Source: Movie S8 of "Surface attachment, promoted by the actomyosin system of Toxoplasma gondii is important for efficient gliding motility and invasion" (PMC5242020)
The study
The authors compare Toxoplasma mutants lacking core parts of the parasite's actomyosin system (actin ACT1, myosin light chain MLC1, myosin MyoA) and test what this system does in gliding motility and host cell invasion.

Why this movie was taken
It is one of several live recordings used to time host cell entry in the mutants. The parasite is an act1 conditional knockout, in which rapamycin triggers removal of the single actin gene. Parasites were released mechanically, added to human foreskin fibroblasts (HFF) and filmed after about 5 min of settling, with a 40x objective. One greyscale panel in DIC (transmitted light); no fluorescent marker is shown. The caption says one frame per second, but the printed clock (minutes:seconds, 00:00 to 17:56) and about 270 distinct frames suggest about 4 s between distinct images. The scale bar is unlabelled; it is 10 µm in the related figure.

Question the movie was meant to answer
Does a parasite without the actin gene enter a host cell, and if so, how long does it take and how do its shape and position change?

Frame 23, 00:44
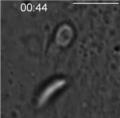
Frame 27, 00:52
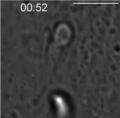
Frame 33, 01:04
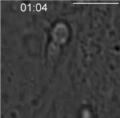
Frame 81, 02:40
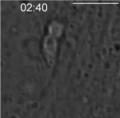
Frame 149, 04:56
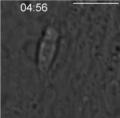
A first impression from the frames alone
A ring-like body appears just inside the waist during the forward slide: possible passage of the parasite nucleus. By 02:32, after the 1.5 µm slide that starts at 01:52, the front lobe shows a rimmed oval about 2–3 µm across directly ahead of the waist. It was not distinct at 02:02, stays through 03:34 and blends into the body by 04:04. The stall follows, and the waist later opens. The nucleus is the largest organelle and must squeeze through the junction. Later published work (Del Rosario et al., 2019) reported that parasite F-actin helps the nucleus pass. A parasite lacking actin might slow at this point, so the single slide could be the nucleus going through. Identification from DIC is a guess; it could be a lens effect of the lobe.

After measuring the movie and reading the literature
Ring near the waist is probably cell outline
An oval ring does appear in one half-entered, actin-less parasite just ahead of its pinched waist, but its long sides are the parasite's own bright edges and its outside half shows a similar ring, so this unlabelled movie does not show the nucleus passing through.

First, what could not be tested: no nuclear marker, junction marker or focal series exists for this movie, so the identity of the ring cannot be settled. And one test went against my preferred reading: in the fast act1 invader (S7), the inside lobe shows no ring (0 of 2 frames).

A parasite lacking actin has put its front half into a fibroblast and is pinched into two lobes. The question was whether an oval ahead of the pinch is the nucleus going through.

The ring is in the pixels, in one parasite. It sharpens at frames 69-71, late in the forward slide, lasts to about 117-119 and fades as the waist opens. It is about 2.1 µm across.

Its long sides are the parasite's bright margins: the spacing is 9.5-10 px with the ring and 9.5-9.8 px in frames 123-147 without it. The outside lobe shows a similar ring, and the rounded parasite before entry scores highest. In 2 of 3 other invasion movies the outside part shows an oval with light and dark reversed. A rounded lobe in one focal plane could do this, but those ovals could also be nuclei. The front cap behind a tapered tip, and front contrast that outlasts rear contrast, are not explained by the outline.

The motion does not show a body crossing. A bright arc was ahead of the waist before the slide (30 of 30 tracker settings). In the 12 settings near the axis it moved 0.7-1.0 µm past the waist; off-axis settings were unreliable, ranging from -1.1 to +1.1 µm over all 30. The rear lobe shortened by about 0.7 µm. That is short for a 2 µm body to go from wholly behind to wholly ahead, though a squeezed nucleus might, or one already under way might finish.

In the passages and figures seen, the source paper times penetration only; Fig. 7d shows this parasite with junction arrows and a YFP image, no nuclear label. Del Rosario et al. (PMC6893294) later reported stalls in these mutants approximately when the nucleus reaches the junction, and squeezed nuclei in fixed, stained wild-type and mutant parasites. The biological idea is published there with better evidence; only the oval remains, unproven.

Verdict: ring present (1 of 1), its restriction to the front lobe not confirmed, passage of the nucleus in this slide not supported (about 5%). Lobe-edge effect about 60%, nucleus already at the junction about 28%, other vesicle about 7%. These are judgements. A live nuclear dye with a junction marker would decide.

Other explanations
1. Nucleus in mid-body, already at or partly through the junction, seen more clearly as the front lobe fills: about 28%. FOR: plausible size and position; an internal front cap that moves with the body; no ring in the S7 inside lobe. The oval in a second crescent parasite (frame 15) scored 11.3, below the background 95th percentile of 13.1, so it gives little support. AGAINST: no marker; sides are body margins.
2. Nucleus going from wholly behind to wholly ahead of the waist during this slide (first reader's strong reading): about 5%. FOR: timing. AGAINST: net movement past the waist 0.7-1.0 µm in the usable tracks (12 of 12 near-axis settings), less than a 2 µm body needs; the arc was ahead of the waist earlier; no ring is seen crossing (0 of 1 event). An elastic nucleus squeezed to under 1 µm and elongated weakens this distance argument.
3. Vesicle, vacuole, or boundary of the forming vacuole: about 7%. Cannot be excluded in one transmitted-light plane.

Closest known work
PMC6893294 (Del Rosario et al., 2019), opened at passages. Same: act1 cKO entering HFF, stalls up to 8 min, said to occur approximately when the nucleus reaches the junction; fixed parasites with DAPI and Ron2 show the nucleus squeezed to about 50% of its diameter (under 1 µm). Differs: nuclear label in fixed cells there; here one unlabelled live parasite with a full-lobe-width oval after a slide. Left as new: only the unproven oval.
PMC5101828 (2016), opened at passages. Same: a waist so tight that the parasite looks almost split in two. Differs: myoA mutants and host membrane ruffles; no nuclear claim in the passages seen.
PMC4316648 (2014): abstract opening only, not opened.

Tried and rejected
Cannot be run here: nuclear label, junction label, focal series, wild-type control movie.
Run and against my reading: no ring in the S7 inside lobe (0 of 2 frames); front contrast persists after rear contrast falls; ring null maximum of 30.4 in the main movie.
Run and weakened: my earlier statement that three movies show the oval is cut to 2 of 3, since the S10 fits locked onto a bright neighbour. The arc track holds near the axis but fails at 1-2 px to one side; after frame 101 it jumps and is discarded.
Rejected: first kymograph with wrong scale; waist from minimum halo width, too noisy; background sharpness as the cause of the ring. Drift registration differs by up to 2 px among patches, so distances are relative to the waist.

